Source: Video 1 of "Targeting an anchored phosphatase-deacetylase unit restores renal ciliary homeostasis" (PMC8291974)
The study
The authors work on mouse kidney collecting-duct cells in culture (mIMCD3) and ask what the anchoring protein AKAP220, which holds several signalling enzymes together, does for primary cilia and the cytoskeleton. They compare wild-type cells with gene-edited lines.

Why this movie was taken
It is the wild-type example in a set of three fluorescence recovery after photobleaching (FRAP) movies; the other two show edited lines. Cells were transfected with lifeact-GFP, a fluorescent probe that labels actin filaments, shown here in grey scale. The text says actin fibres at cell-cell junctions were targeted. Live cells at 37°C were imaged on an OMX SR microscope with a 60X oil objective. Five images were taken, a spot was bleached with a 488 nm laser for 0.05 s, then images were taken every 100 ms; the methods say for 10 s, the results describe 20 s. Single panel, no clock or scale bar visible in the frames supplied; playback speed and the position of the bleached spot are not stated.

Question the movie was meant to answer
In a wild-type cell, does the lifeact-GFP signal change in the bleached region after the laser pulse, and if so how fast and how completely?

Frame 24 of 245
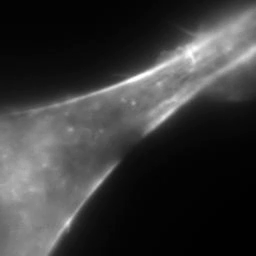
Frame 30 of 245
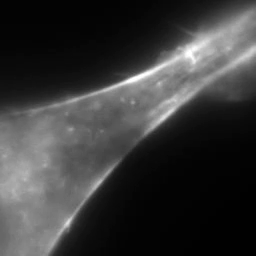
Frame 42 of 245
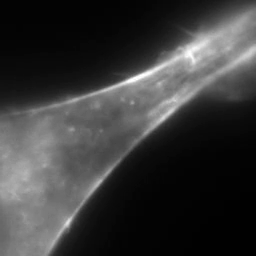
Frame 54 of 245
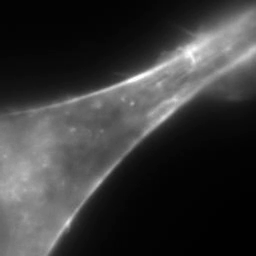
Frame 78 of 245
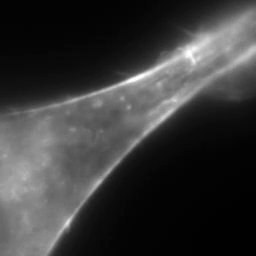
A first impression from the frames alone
Bundle and adjacent cytoplasm refill in step, so recovery may report probe transport as much as actin turnover. SEEN: The pulse leaves a shadow reaching well into the cytoplasm. That shadow shallows at about the same fractional pace as the bundle deficit, and the deficit broadens as it fades. No sharp front moves along the bundle and neither end recoils. KNOWN: Lifeact binds actin weakly and exchanges quickly. INFERENCE: The half-time probably depends on effective diffusion and local geometry as well as filament dynamics. A difference between wild-type and AKAP220-edited cells could then partly reflect actin density, free-probe fraction or cell shape.

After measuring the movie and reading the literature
Bleached actin probe spreads along the cell edge
After a laser pulse darkens an actin-labelled cell edge, neighbouring stretches of that edge grow slightly darker while the centre refills (3 of 3 cells), so the refilling speed partly reflects how the fluorescent tag moves and not only how actin filaments are rebuilt.

What cannot be settled comes first: spot size was not varied, there is no GFP-actin or free-GFP movie, and each genotype is one cell. Model fits did not identify the mechanism.

A laser pulse erased lifeact-GFP from a short stretch of actin bundle at the edge of a wild-type kidney cell. The first reader saw the cytoplasm behind it darken and proposed that both refill together because the probe moves.

The movie holds 41 distinct images, each repeated about six times and apparently rescaled to one mean brightness. I measured relative to pre-bleach images and a distant region.

The shadow is real, and along the bundle it spreads in 3 of 3 cells. In wild type, bundle 43-54 pixels from the centre darkened from 0.047 to 0.078 over four images as the centre refilled, while bundle beyond 55 pixels was unchanged (0.021 to 0.022). Knockout and PP1-binding mutant behave alike, with some dimming of the distant bundle too. Refilling in place cannot darken neighbours, so probe movement probably contributes.

Several measurements go the other way. Wild-type cytoplasm flanks do not deepen, the bleached total is not conserved, half-time hardly depends on window length up to 15 pixels, and simple in-place exchange fits the pixels better than simple diffusion in 2 of 3 cells. Transport alone is not the answer.

'In step' holds in 1 of 3 cells, and only beside the bundle, where blur may help. Wild-type half-times are 2.8 images in the bundle, 3.2 beside it, 4.3 and 7.7 deeper. In both edited cells the bundle is slower than cytoplasm at 10-15 pixels (6.3 against 5.1; 4.4 against 3.1), but exponential fits separate them weakly, and in the mutant deeper cytoplasm does not differ. Edited cells also have brighter bundles over dimmer cytoplasm (3.1 and 2.4, against 1.6). Probe retention by more actin is thus a possible, untested alternative to altered filament turnover.

The paper plots one curve per cell type and reads filament dynamics; in the passages and Figure 4 that I viewed, probe diffusion is not treated. The figure says Actin-GFP, Methods say lifeact-GFP. Text half-times for wild type and knockout are opposite to Figure 4R. The movies agree that wild type is fastest but not on the order of the edited cells.

The nearest paper already shows lifeact recovering in about two seconds, far faster than other probes, and attributes this partly to monomer binding. New here is only the spatial spread and the bundle/cytoplasm comparison in three cells: a caution about one inference, not a new phenomenon.

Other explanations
1. In-place exchange or filament turnover only: about 0.07. For: better pixel fit in 2 of 3 cells. Against: bundle flanks deepen in 3 of 3.
2. Diffusion with instant binding: about 0.1. For: spreading. Against: poor fit; predicts WT bundle 0.62 one image after bleach, seen 0.51; half-time lag in 2 of 2 edited cells.
3. Real genotype difference in filament dynamics or binding sites: compatible with the best explanation, undecidable here. For: bundle half-time longer than that of cytoplasm at 10-15 px in both edited cells (KO 6.3 [6.2-6.4] vs 5.1 [4.7-5.5]; dPP1 4.4 [4.1-4.8] vs 3.1 [2.6-4.0]) but not WT. Against: exponential fits separate them weakly (KO 7.5+/-0.2 vs 6.8+/-0.4; dPP1 4.9+/-0.2 vs 4.4+/-0.3); in dPP1 the 16-24 px band (4.6) does not differ from the bundle and bundle recovery overtakes cytoplasm by image 15 (0.75 vs 0.69). Shape, contrast and bleach depth also differ.
4. Artefact (rescaling, blur, slow dimming, drift): about 0.08. A global rescaling cancels in local/far ratios and fixed blur cannot grow, but blur mixes bundle with the 5-9 px band, and distant KO bundle dims to 0.90 by the last image, so late flanks are not used.
5. Reversible GFP dark state: not tested; it would not by itself darken flanks.

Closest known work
Nearest, opened: PMC5920084. Lifeact-GFP FRAP half-time 2.3 s in COS-7, F-tractin 6.7 s, Affimers up to about 53 s; fast Lifeact recovery attributed partly to binding monomers as well as F-actin; mCherry-actin recovery unaffected. Same: lifeact recovery is a property of the probe. Left as new: the spatial spread of the deficit and the bundle/cytoplasm comparison in these three AKAP220 movies only.
Also opened: PMC10976963, LifeAct and DARPin FRAP used as binding kinetics; PMC9639824, diffusion-dominant turnover completes in seconds and needs spatiotemporal analysis; PMC4122166, FRAP of actin as turnover in spines with G-actin diffusion not limiting; PMC7688639, Lifeact 'highly dynamic', single-exponential in vitro binding; PMC7717565, no FRAP passage found.
Abstracts only: PMC8205911, PMC6451077, PMC12709255, reaction-diffusion and geometry in FRAP.
Recalled, not found: Riedl 2008; Sprague and McNally 2004.

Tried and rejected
Constant movie mean as conserved signal: rejected, display rescaling. 245 frames as time points: rejected, 41 distinct images. Two-dimensional simulations to separate diffusion, local-equilibrium binding and slow off-rate: not decisive, very poor in dPP1, where the bundle class caught little bundle (bound/free 0.19; also 0.21 in WT), so no diffusion coefficient or off-rate is claimed. Conservation of the integrated deficit: not met. Small-window length test: flat, so it does not support transport. The 25-35 px band: too noisy for a half-time. An earlier draft quoted the WT integrated deficit one time point off; corrected here to 52% and 36% at u12. Videos 4-6 (Arl13b) not opened: different probe and compartment.

